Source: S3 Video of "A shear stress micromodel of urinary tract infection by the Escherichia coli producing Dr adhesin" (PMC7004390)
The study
The authors pass E. coli through a parallel plate flow chamber over human bladder T24 cells or type IV collagen, and test how fluid shear stress affects bacterial adherence through Dr fimbriae.

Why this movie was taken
Dr+ E. coli (lab strain AAEC191 carrying the dra genes on a plasmid) express GFP (green) and are filmed on a layer of unlabelled T24 cells. Bacteria are first loaded at 0.01 pN/µm², then bacteria-free medium is passed at shear stress raised in steps from 0.06 to about 18.5 pN/µm². The lower steps, up to 4.62, last 264 s each; the last two last 65 and 30 s. Printed labels give the stage and shear stress; "Detachment" is the authors' name for the stepped-flow stage. Single panel, 10x widefield fluorescence. Exposure is set so that floating bacteria blur out and surface-bound ones appear as spots. Playback is 30-fold accelerated; the first 4 min at 0.28 pN/µm² are left out. No clock. Scale bar 50 µm.

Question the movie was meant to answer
What happens to surface-bound bacteria, and to the cell layer, as shear stress is increased?

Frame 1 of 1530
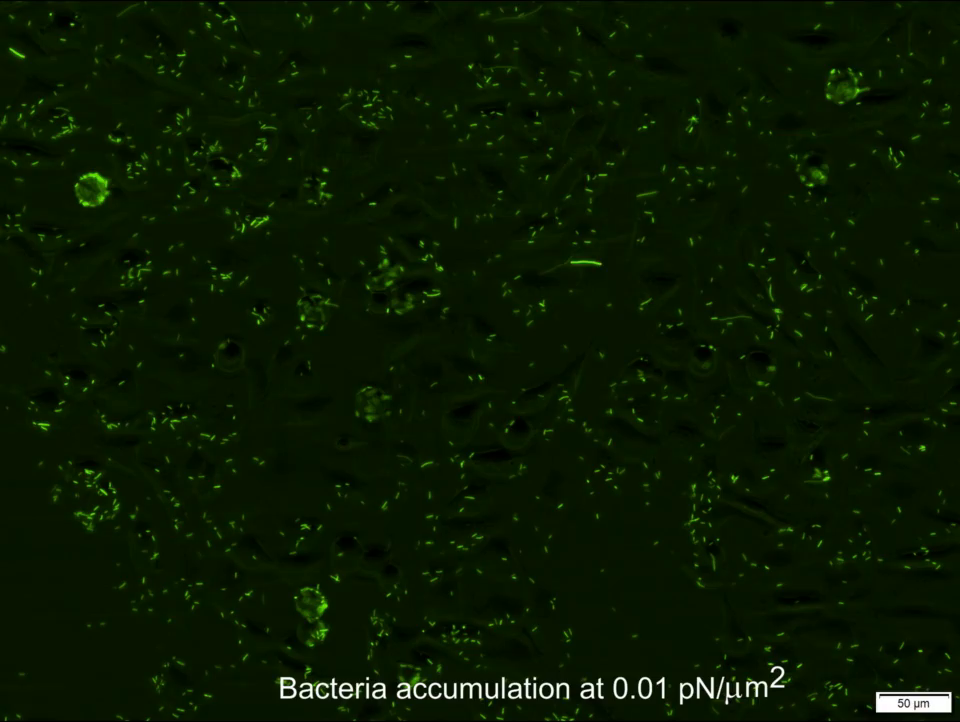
The system is an infected bladder epithelium reduced to two partners and a flow: *E. coli* carrying Dr fimbriae, and a layer of human T24 cells. From other work, these thin surface polymers are built largely of DraE subunits, which bind decay-accelerating factor (CD55) on host membranes, and also type IV collagen. The AAEC191 host lacks type 1 fimbriae, so adherence here should rest mainly on Dr. In the urinary tract such bonds must resist urine flow. The experiment will test this by raising drag until bacteria, or the cells beneath them, give way.

At 0.01 pN/µm², loading is well advanced: many GFP-expressing rods are sharp enough to count as surface-bound. They lie in many orientations, so this weak flow has not aligned them. A few are long filaments, probably cells that grew without dividing, which should feel more drag.

Binding is uneven. Bacteria gather in patches the size of single T24 cells and densely coat several rounded ones, while other areas are almost bare. Differences in receptor density could explain this, as could exposed height or gaps in the layer. The rounded cells may be dividing, dying or poorly spread, and they protrude into the flow, so they may be the weakest host attachments.

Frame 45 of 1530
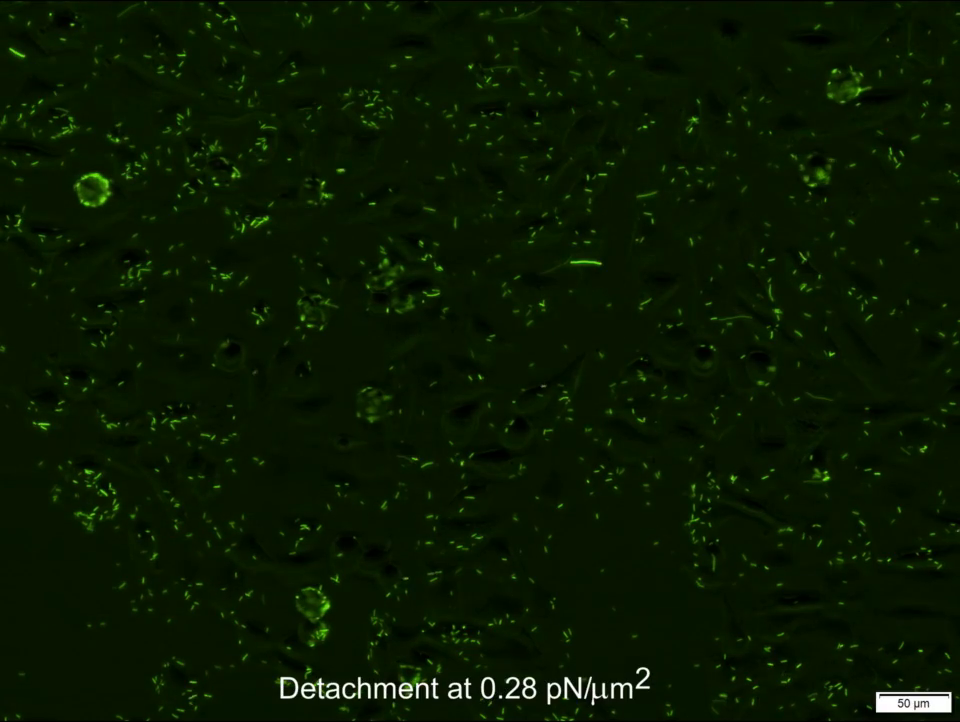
The Dr-mediated attachment comes through the change from loading to washing almost untouched. Bound rods are as numerous around the change as before it, and about 95% keep their places. The label has only just switched to 0.28 pN/µm², 28 times the loading shear. About 4 min of flow are said to be cut from the movie here, yet the protruding rounded T24 cells still sit within about 1–2 µm of their loading positions. They have just rocked slightly upstream and are starting forward, as if fresh load were only now arriving, so endurance at 0.28 remains to be tested. By my estimate, drag on each rod will be only a few piconewtons. Many DraE–CD55 bonds probably share that load, so single bonds can break and re-form without freeing the bacterium.

Most rods also keep their individual orientations, which argues for anchoring at several points along the body; a rod tethered at one end should swing downstream. A few individuals have gone or appeared at new positions, and some blurred bacteria pass by, so a small, weakly bound fraction may be turning over.

The T24 layer is holding too, although bacteria on some rounded cells have rearranged, most clearly in the central cluster, probably because the host cells are changing shape or shifting beneath them.

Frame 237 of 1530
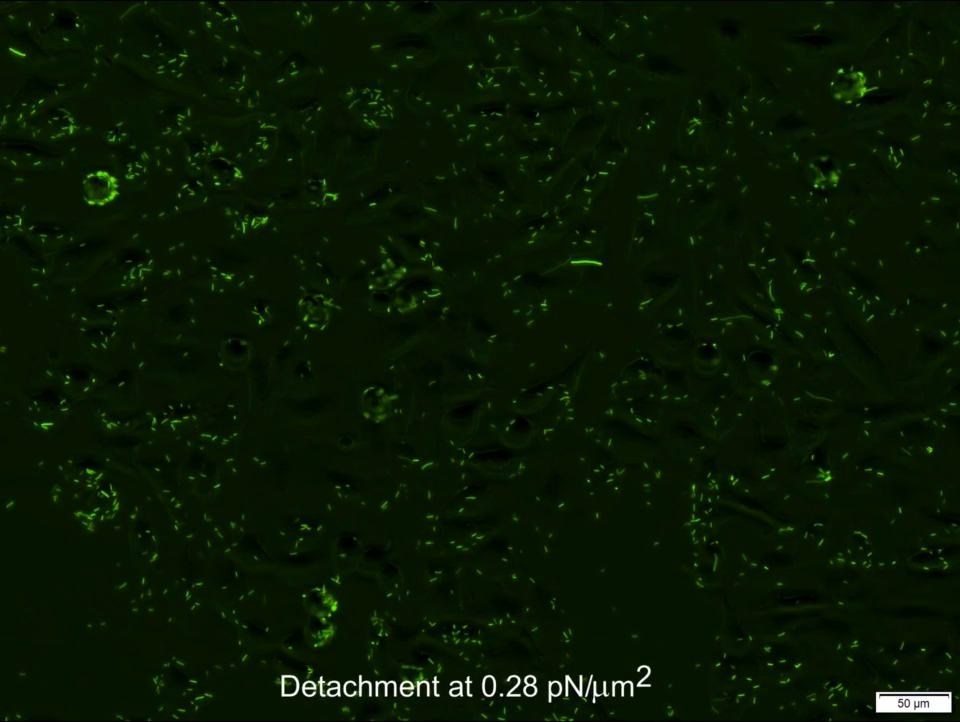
The weakest mechanical link is beginning to show, and it is in the host cells rather than the bacterial bonds. Several rounded T24 cells, including the heavily coated one and the stacked pair, shift about 3–6 µm in the same direction, while rods and filaments on flat cells beside them keep their places and orientations. That shared direction suggests drag pushing them downstream. The coated cell moves mostly early, then barely creeps, as expected if its few remaining adhesions and cortex stretch until they balance the load; slight rolling is also possible. So rounded cells are held, but less rigidly than I noted earlier.

Their bacteria travel with them, so the Dr-mediated grip outlasts the host cell's movement. The coat also looks more clumped and sharper, probably because the cells turned, changed shape or settled lower, though a focus change could contribute.

Elsewhere, only occasional rods appear or vanish, so steady shear at this level removes few.

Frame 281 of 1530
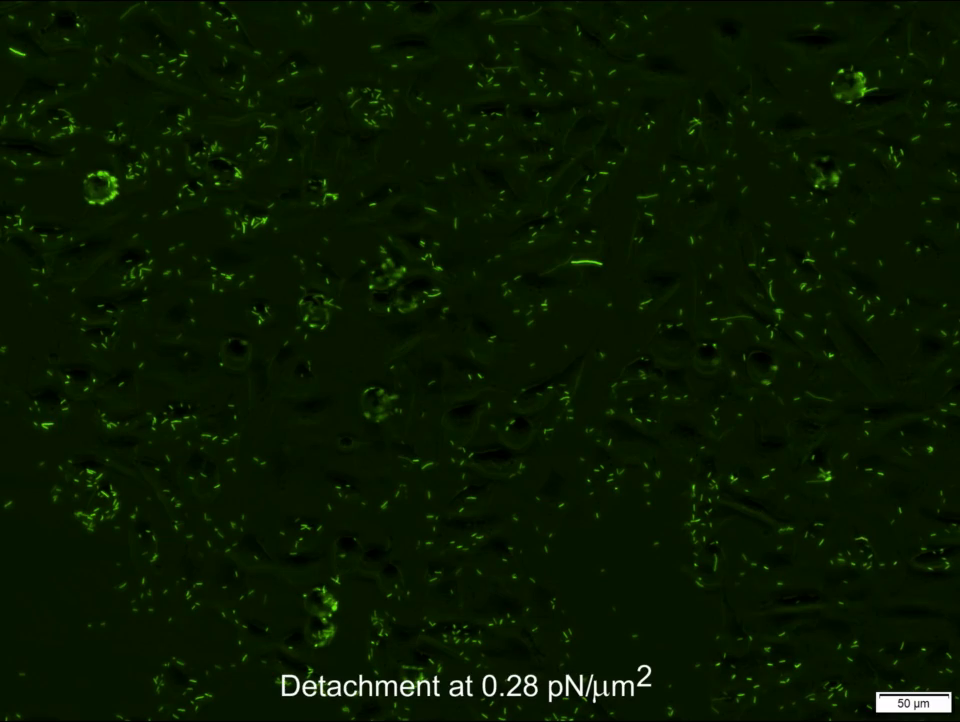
The system has nearly settled at 0.28 pN/µm²: drag and the attachments resisting it appear balanced at both levels, bacterium to host cell and host cell to substrate. The heavily coated rounded cell, which moved earlier, now stays in place with its bacteria, as does the stacked pair. That supports stretching to a limit over progressive peeling, because peeling cells should keep moving or let go under the same load.

Most rods and filaments on flat cells also keep their positions and angles, so continued flow adds little detachment. Multiple Dr bonds per bacterium, probably re-forming faster than they all fail, could explain this stability.

The main exception is the central cluster, where bacteria shift slightly relative to one another and the outlines of the lower rounded cells become less distinct, while the cluster as a whole stays put. Host cells changing shape or turning beneath their bacteria is the likelier cause, though small focus changes could contribute.

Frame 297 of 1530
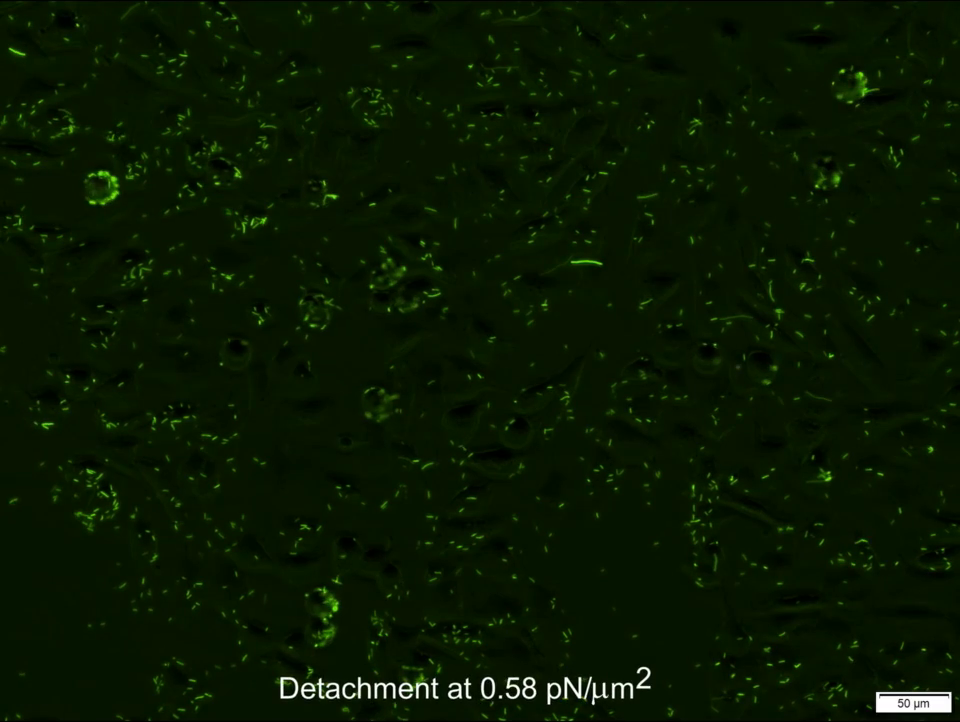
The T24 cells' attachments reveal elasticity as shear doubles to 0.58 pN/µm². Around the step, the heavily coated rounded cell springs back about 5–6 µm, opposite to its earlier downstream drift and almost to where it sat during loading, and within seconds returns nearly to its former position. The other rounded cells make the same excursion, mostly by about 3 µm but by more than 5 µm in one of the two farthest downstream. Flat cells and their rods recoil by only a fraction of a micrometre, so the field as a whole did not move. Flow probably paused or dropped during the change, letting stretched adhesions and cortex recoil before the new load extended them again.

This near-complete reversibility strengthens the stretching explanation and weakens peeling or one-way rolling as the cause of the earlier drift. Twice the shear has so far pushed these cells little beyond their old positions, though slower creep may follow.

The bacterial coats travel both ways with their host cells, and most rods and filaments elsewhere remain. Dr-mediated bonds therefore survive this unload–reload cycle with no obvious burst of detachment.

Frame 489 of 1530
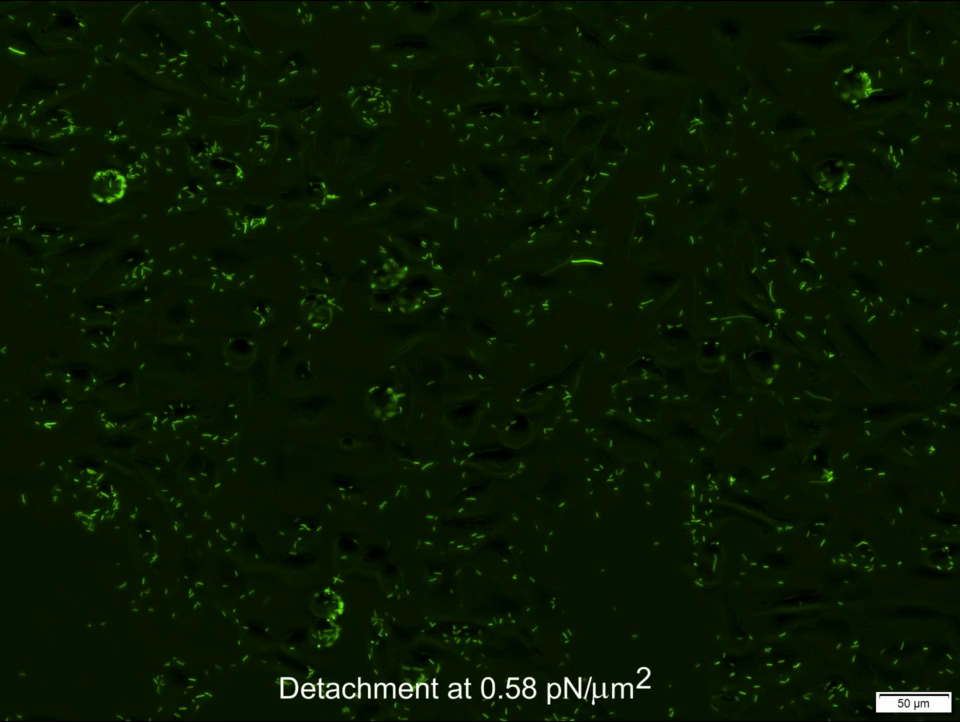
The rounded T24 cells yield slowly under the doubled shear, like viscoelastic bodies on a leash. The heavily coated cell moves about 5 µm farther downstream, fastest at first and then by ever smaller steps. Several other rounded cells, including the stacked pair, shift about 2–4 µm the same way. This is the creep I thought might follow the initial recovery. Adhesions and cortex are probably extending and remodelling under load, although some bonds to the substrate may also be peeling, and only another unloading would separate the two.

On the two rounded cells farthest downstream, bacteria now lie more toward the lee side. The hosts may be tilting or rolling forward, carrying their bacteria with them, though bacteria sliding over the membrane or a slight focus change could contribute.

On flat cells, most rods and the long filaments keep their positions and angles, with only scattered losses or shifts. Dr-mediated attachment therefore still holds at 0.58 pN/µm², while the protruding host cells deform.

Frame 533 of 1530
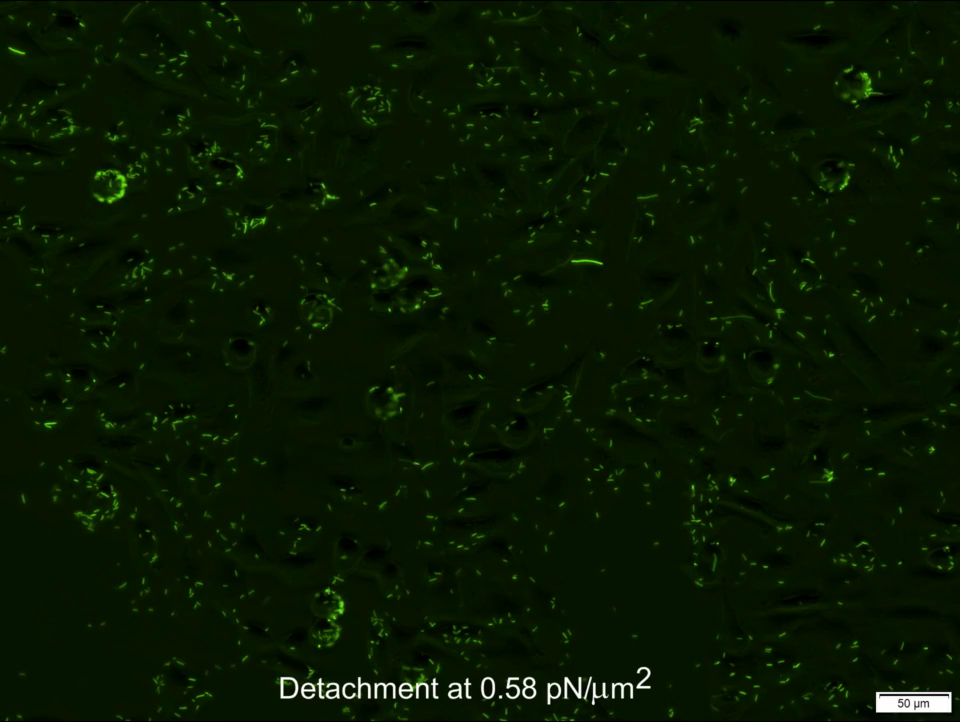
The rounded T24 cells have reached a second near-balance, now at 0.58 pN/µm². The heavily coated cell, which had been creeping downstream in ever smaller steps, barely moves over this interval, and the stacked pair and the other rounded cells also hold their positions. Creep that fades under constant load fits a viscoelastic attachment extended to a new limit. Continuous peeling is less likely, since losing bonds would load the remaining ones more and tend to speed the cell up. Some early peeling that has since stopped remains possible.

The bacteria show the same stability. Rods and long filaments on flat cells keep their places and angles, and the coats on the rounded cells stay in place apart from slight changes in the central cluster. I see no clear wave of loss, so prolonged exposure at this shear does not visibly wear down Dr-mediated adherence; bonds that break are probably replaced before a bacterium loses all of them.

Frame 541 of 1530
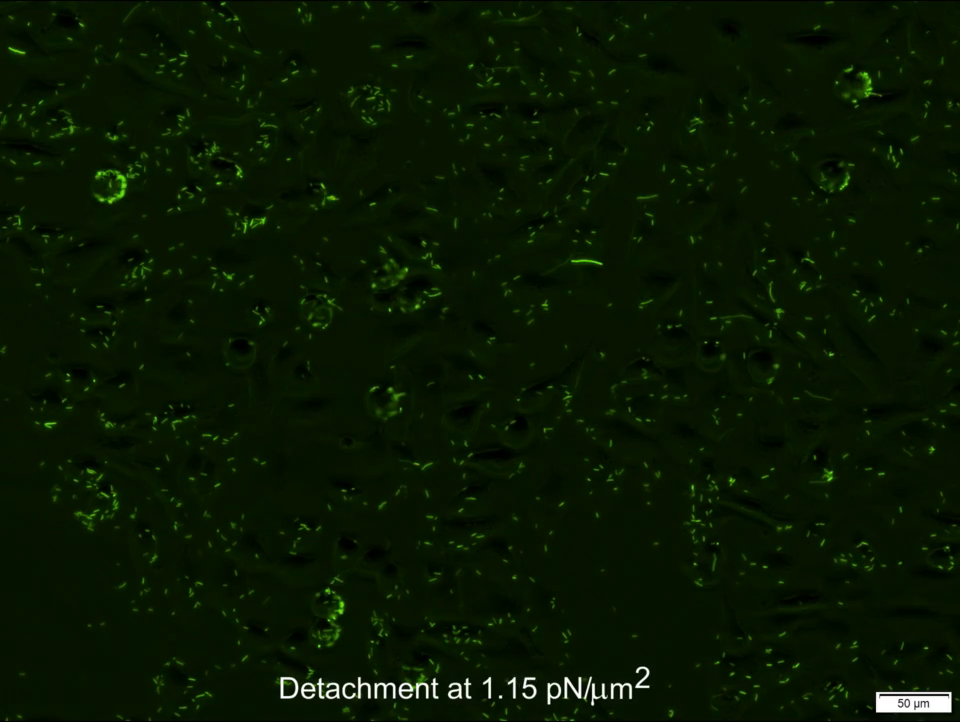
The rounded T24 cells recoil again as shear doubles to 1.15 pN/µm², and this second unloading helps separate stretch from lasting change. For a few seconds around the step, the heavily coated cell springs back upstream about 3 µm and several other rounded cells about 2–5 µm. All then return almost to their former positions, while rods on flat cells barely move. A drop in flow probably released elastically stored tension again.

The coated cell's rebound is smaller than its roughly 5 µm of creep at 0.58. Some of that creep may therefore be remodelling, slow viscous strain or limited peeling, though the pause may have been too short for full recovery. A nearly bare rounded cell recoils at least as far, so this compliance probably comes from the host's own adhesions and cortex rather than from its bacterial load.

Coats again ride with their cells, and most rods and filaments remain. Dr-mediated bonds show no immediate mass failure at this shear, but only a few seconds have been tested.

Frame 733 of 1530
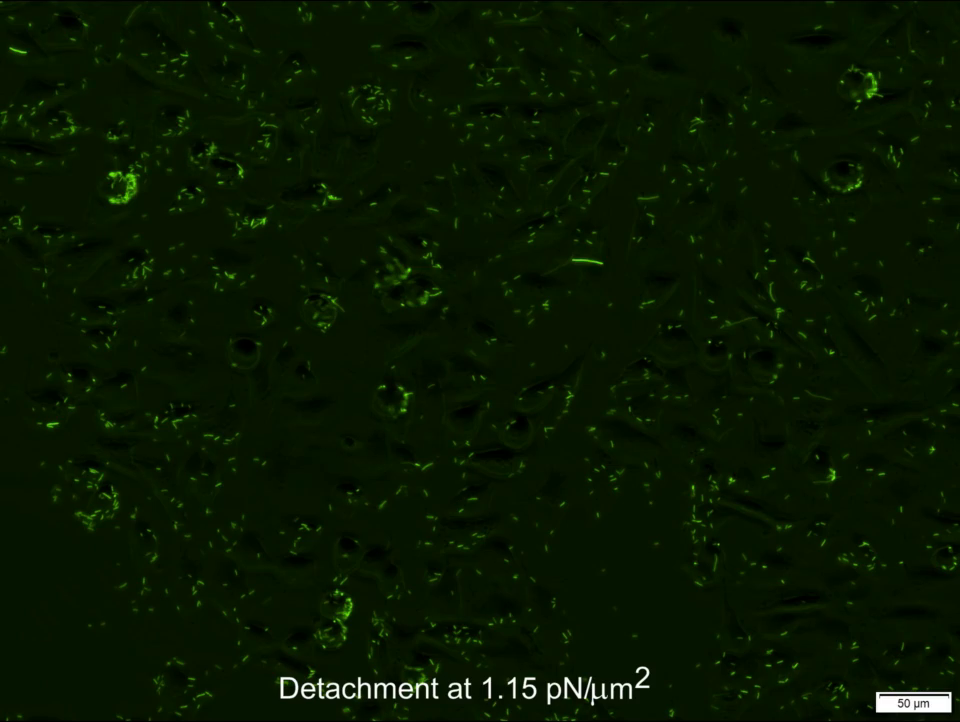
The rounded T24 cells lean farther downstream at 1.15 pN/µm², again creeping viscoelastically but over a larger distance. The heavily coated cell and one of the two farthest downstream each move about 8 µm, the stacked pair about 6 µm and the nearly bare cell about 3 µm. The coated cell moves fastest early and then slows, so its adhesions and cortex are probably extending toward another limit. Some substrate bonds may also be peeling, but none of these cells lets go.

The coats become more lopsided: bacteria gather on the lee side and leave the upstream face barer, most clearly on the coated cell and the two farthest downstream. Flow also applies torque to a protruding cell, so forward tilting or partial rolling is likely, though deformation or bacteria sliding across the membrane could contribute.

On flat cells, most rods and the brightest filament keep their positions and angles, with only scattered losses. Dr-mediated adherence therefore withstands minutes at this shear, while the hosts' own anchorage visibly yields.

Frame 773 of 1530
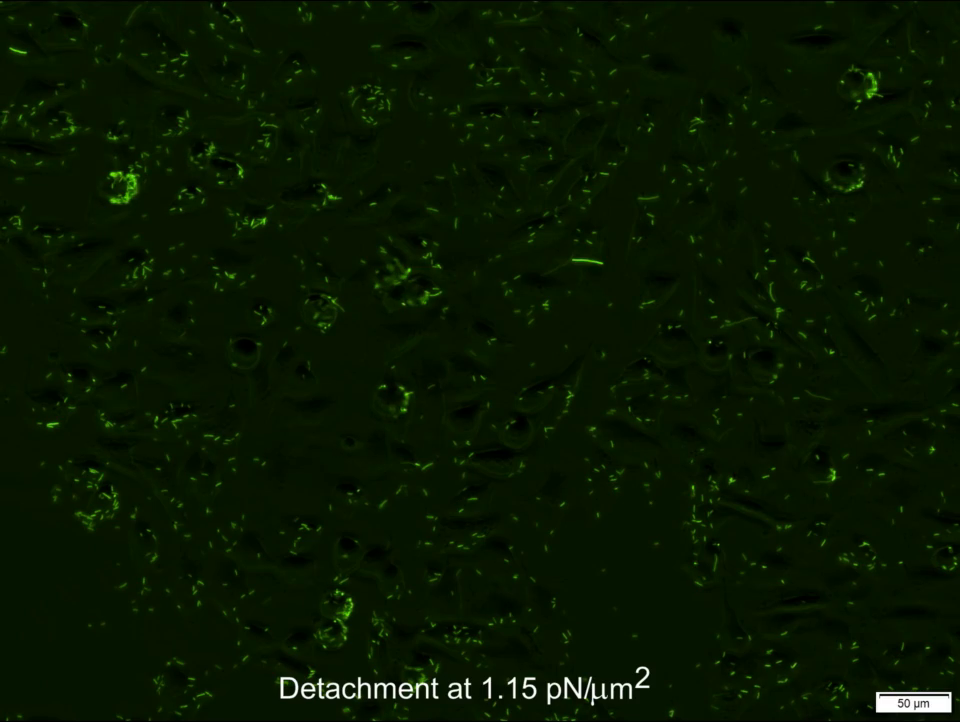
The rounded T24 cells have nearly reached a third balance, now at 1.15 pN/µm². The heavily coated cell creeps at most another 1 µm or so downstream in roughly 40 s, and the stacked pair, the nearly bare cell and the two farthest downstream stay leaning with little further motion. Fading creep again fits a viscoelastic anchorage reaching its limit better than accelerating peeling.

From one balance to the next, the coated cell moved about 6–7 µm after shear rose by 0.30 and about 8 µm after it rose by 0.57. The nearly bare cell and the steadier of the two farthest downstream moved about 4 µm each time. Displacement therefore grows less than the added load, which modestly supports the stiffening I suggested earlier.

The lee-side gathering of bacteria has also stopped growing. Bacteria sliding steadily over the membrane should keep accumulating there, so this favours host tilting that ended as the cells settled. Rods and filaments on flat cells keep their places and angles with no clear loss, so Dr-mediated adherence is holding late in this step.

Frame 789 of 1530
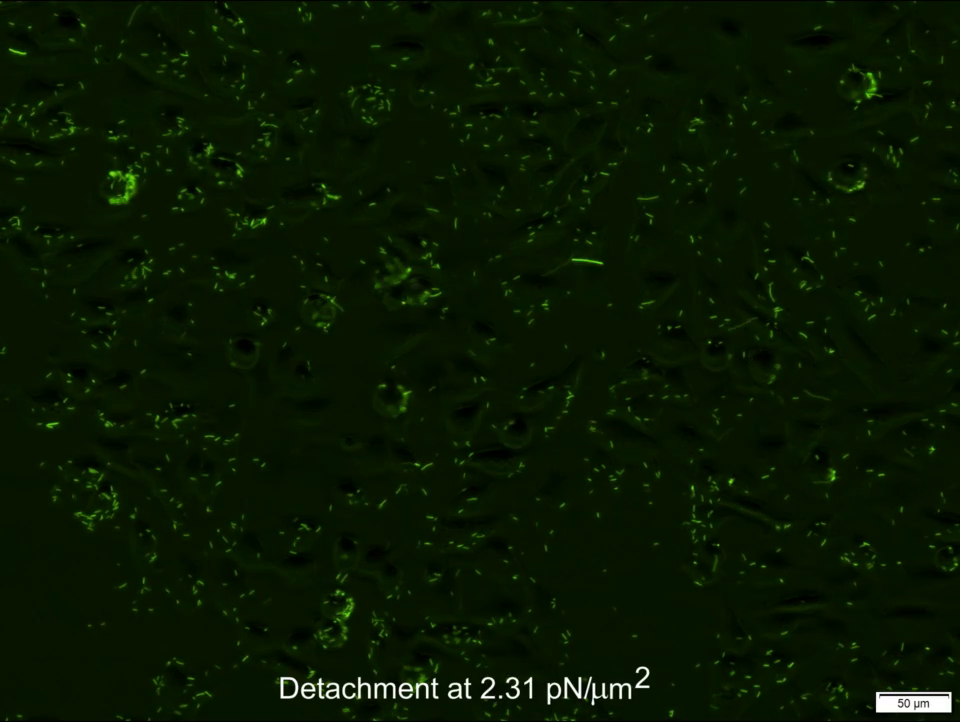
The rounded T24 cells spring upright again as shear doubles to 2.31 pN/µm², and this largest recoil so far shows how much of their lean is stored elastically. Around the change, the heavily coated cell jumps roughly 4–5 µm upstream, and the nearly bare cell and a rounded cell below the central cluster go about 6–8 µm. Within seconds all are back near their former positions, presumably as flow resumes after a brief pause. Much of the 8 µm the coated cell crept at 1.15 was therefore recoverable; the rest may be slow viscous strain or limited peeling.

During the recoil, bacteria on the cell below the cluster lose their lee-side gathering and blur, then regain both pattern and sharpness. Such rapid reversal strongly supports host tilting over bacteria sliding; the blur probably means the cell rose out of focus.

Rods and filaments on flat cells stay in place, with no burst of loss, so Dr-mediated bonds survive another doubling, so far for only a few seconds.

